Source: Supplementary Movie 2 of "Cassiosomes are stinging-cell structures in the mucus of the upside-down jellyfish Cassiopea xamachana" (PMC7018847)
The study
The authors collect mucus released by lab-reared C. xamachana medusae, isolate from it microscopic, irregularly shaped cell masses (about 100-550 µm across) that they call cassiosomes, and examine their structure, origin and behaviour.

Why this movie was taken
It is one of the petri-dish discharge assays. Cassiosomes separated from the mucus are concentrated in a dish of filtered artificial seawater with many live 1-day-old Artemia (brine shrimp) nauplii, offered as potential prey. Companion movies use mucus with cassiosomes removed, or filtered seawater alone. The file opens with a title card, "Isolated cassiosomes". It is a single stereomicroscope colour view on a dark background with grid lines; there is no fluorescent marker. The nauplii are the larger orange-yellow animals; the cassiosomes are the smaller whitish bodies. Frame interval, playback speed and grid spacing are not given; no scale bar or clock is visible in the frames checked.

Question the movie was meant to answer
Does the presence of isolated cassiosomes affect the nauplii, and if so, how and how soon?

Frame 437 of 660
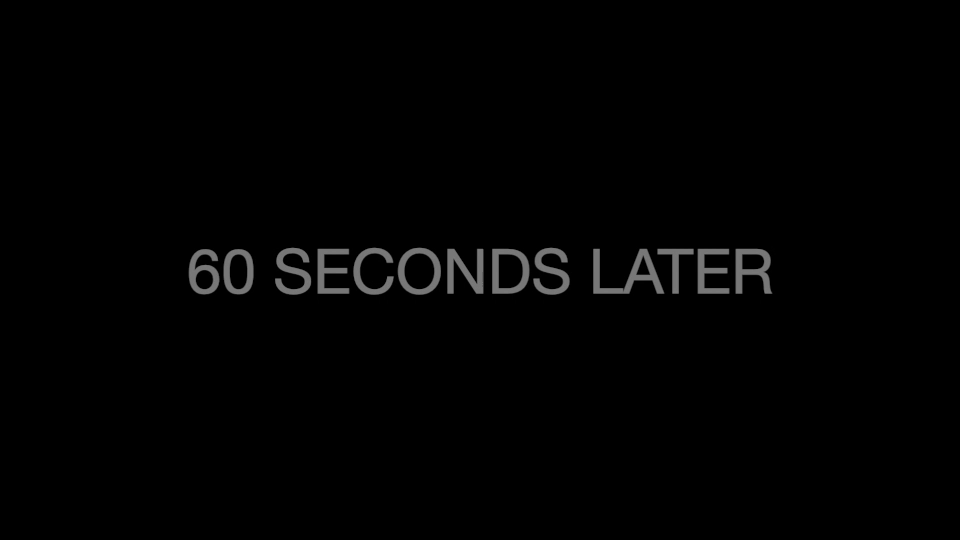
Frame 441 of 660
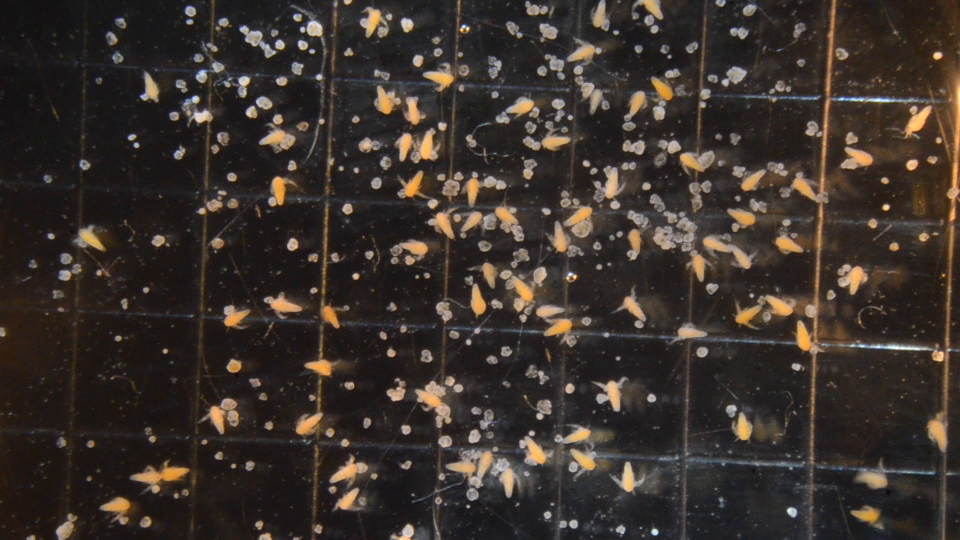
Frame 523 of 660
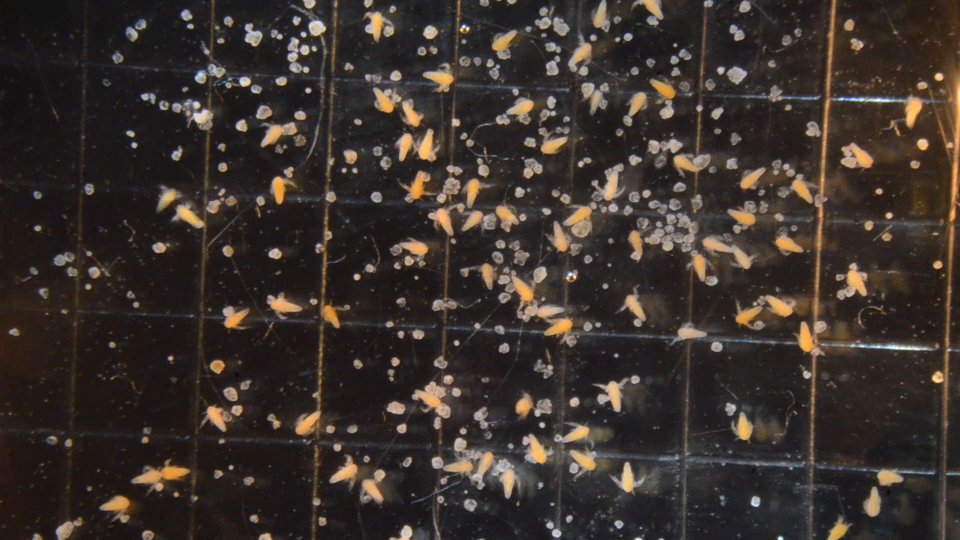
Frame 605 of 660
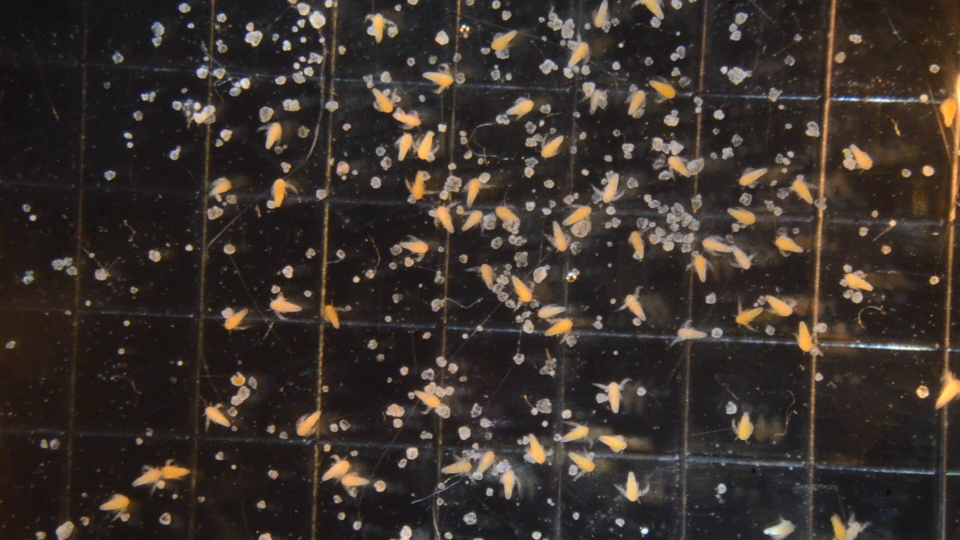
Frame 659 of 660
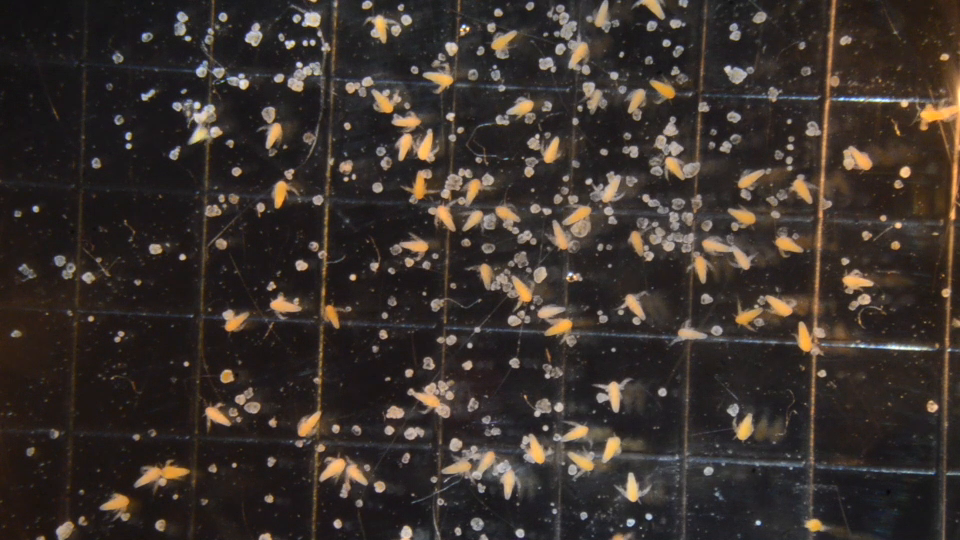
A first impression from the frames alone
A touching pair of cassiosomes moves off a stalled nauplius while others stay and the prey does not recover. Seen: cassiosomes lie on several sides of one motionless nauplius after the cut. Late in the film a touching pair separates from it, others stay against it, and it does not swim again. Inference: attachment may be temporary for some cassiosomes, and impairment does not depend on that pair holding on. Detached bodies might sting again, which would make them mobile, reusable stinging units. Reuse is not shown, and the pair may never have been attached.

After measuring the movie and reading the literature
Stinging cell clumps leave an already-stalled brine shrimp
Beside one brine shrimp larva that has stopped swimming, a tiny swimming stinging body from a jellyfish moves away together with a late-arriving partner and the larva still does not swim, but other stinging bodies stay close to it and at many other stalled larvae they do not leave.

Not shown, first: whether the departing body had stung this larva, was anchored to it, or can sting again. The 60 seconds before the clip are cut and tubules are too fine to see.

Cassiosomes are ciliated clumps of jellyfish stinging cells that swim on their own. The question is whether some let go of a stalled brine shrimp larva without the larva recovering.

The core event is real. The field is steady to 0.05 pixel and no frames repeat. At one stalled nauplius a larger cassiosome stays against the flank from frame 441, starts to separate at about 585-597, and ends with an open gap. The larva does not swim before the film ends.

Three details change the reading. The 'pair' did not attach together: the smaller body swam in, met the larger at about frame 470-480, and never reached the larva. The larva is not motionless: it turns smoothly through about 100 degrees, more than any of 39 other stalled larvae (median 7.5). And the companions do not just stay: one leaves, one closes in, one remains.

It is not unique, and not the rule. Departures are measured at two further larvae, and seen by eye at about 4 of 39 in all; at 10 or more of the 39 a body stays put throughout. In Movie 5, the only other test, one cassiosome shifts along its prey but stays. The control dishes have no isolated cassiosomes.

Was the larger body attached? While the larva turned about 60 degrees it kept nearly the same place on the body, following a flank that swung away from it. So it was coupled: by its own pushing, or by a weak bond. Its similar speed before and after leaving, matching free cassiosomes, favours temporary contact by a motile body (about 50%). Against this, the top companion hardly moved until it left, and many contacts persist, so a weak bond that broke stays likely (about 33%). The turn does not settle it: it continued after the departure, and one larva with no body seen touching it also turned 30 degrees.

The paper reports motility, killing on contact, escape after brief contact, and attached cassiosomes, but no departure from stalled prey in what I read. Nematostella nematosomes are the nearest parallel elsewhere, reported attached to subdued shrimp.

What remains is modest: departure of some cassiosomes from stalled prey, at three measured larvae. Impairment without the departing body is not established, since others remain in contact. Reusable hunters: about 7%, untested.

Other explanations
(a) True but weak nematocyst or mucus attachment that gave way, about 33%. For: L co-rotates over about 60 deg; T is nearly still before leaving; Fig. 3c shows discharged tubules at an attached cassiosome; many contacts elsewhere persist. Against: no tether seen, no jump on release.
(b) Residual limb movement or turning of the prey shed L, about 12%. For: motion energy 3.1 against 2.0-2.7 at other stalled prey; a prey with no contact also turned 30 deg. Against: smooth turn, no swimming; beside two swimming groups the energy is 10-11.
(c) Water flow or dish drift, about 4%. Against: drift <=0.05 px; bodies near the prey move in different directions.
(d) Depth overlap only, about 1% for L. Against: co-rotation. Cannot be excluded for T and W in a 2D view.

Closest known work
Nearest: PMC7018847 (source; opened in passages): motile cassiosomes attach to and kill Artemia; what is left as new is departure from already stalled prey, at 3 measured nauplii.
PMC4877951 (Nematostella nematosomes; opened in passages): free stinging bodies attached to subdued Artemia, spent cnidocysts in the exoskeleton; no departure in passages read.
PMC10826341 (cassiosome survival; opened in passages): same bodies; no prey-contact tracking in passages read.
PMC8698115 (contactless stings; opened in passages): human stings; no prey tracking.
PMC10617991 (abstract only): anemone barbs are single-use, so another sting needs unfired cells.

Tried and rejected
Drift and duplicate frames: excluded. First colour mask cut into the prey; replaced and overlaid. Pair as one attached unit: rejected, S joined mid-clip. Prey strictly motionless: rejected, about 100 deg turn. L as only cause of the turn: rejected, it continues at 0.35 deg/frame after departure begins. 'Contact is usually temporary': rejected by the 39-prey census. Tracks of the small top body near (277,138), and of its clump after frame 621, were lost or short and are not used. Literature searches for detachment or reuse found none.

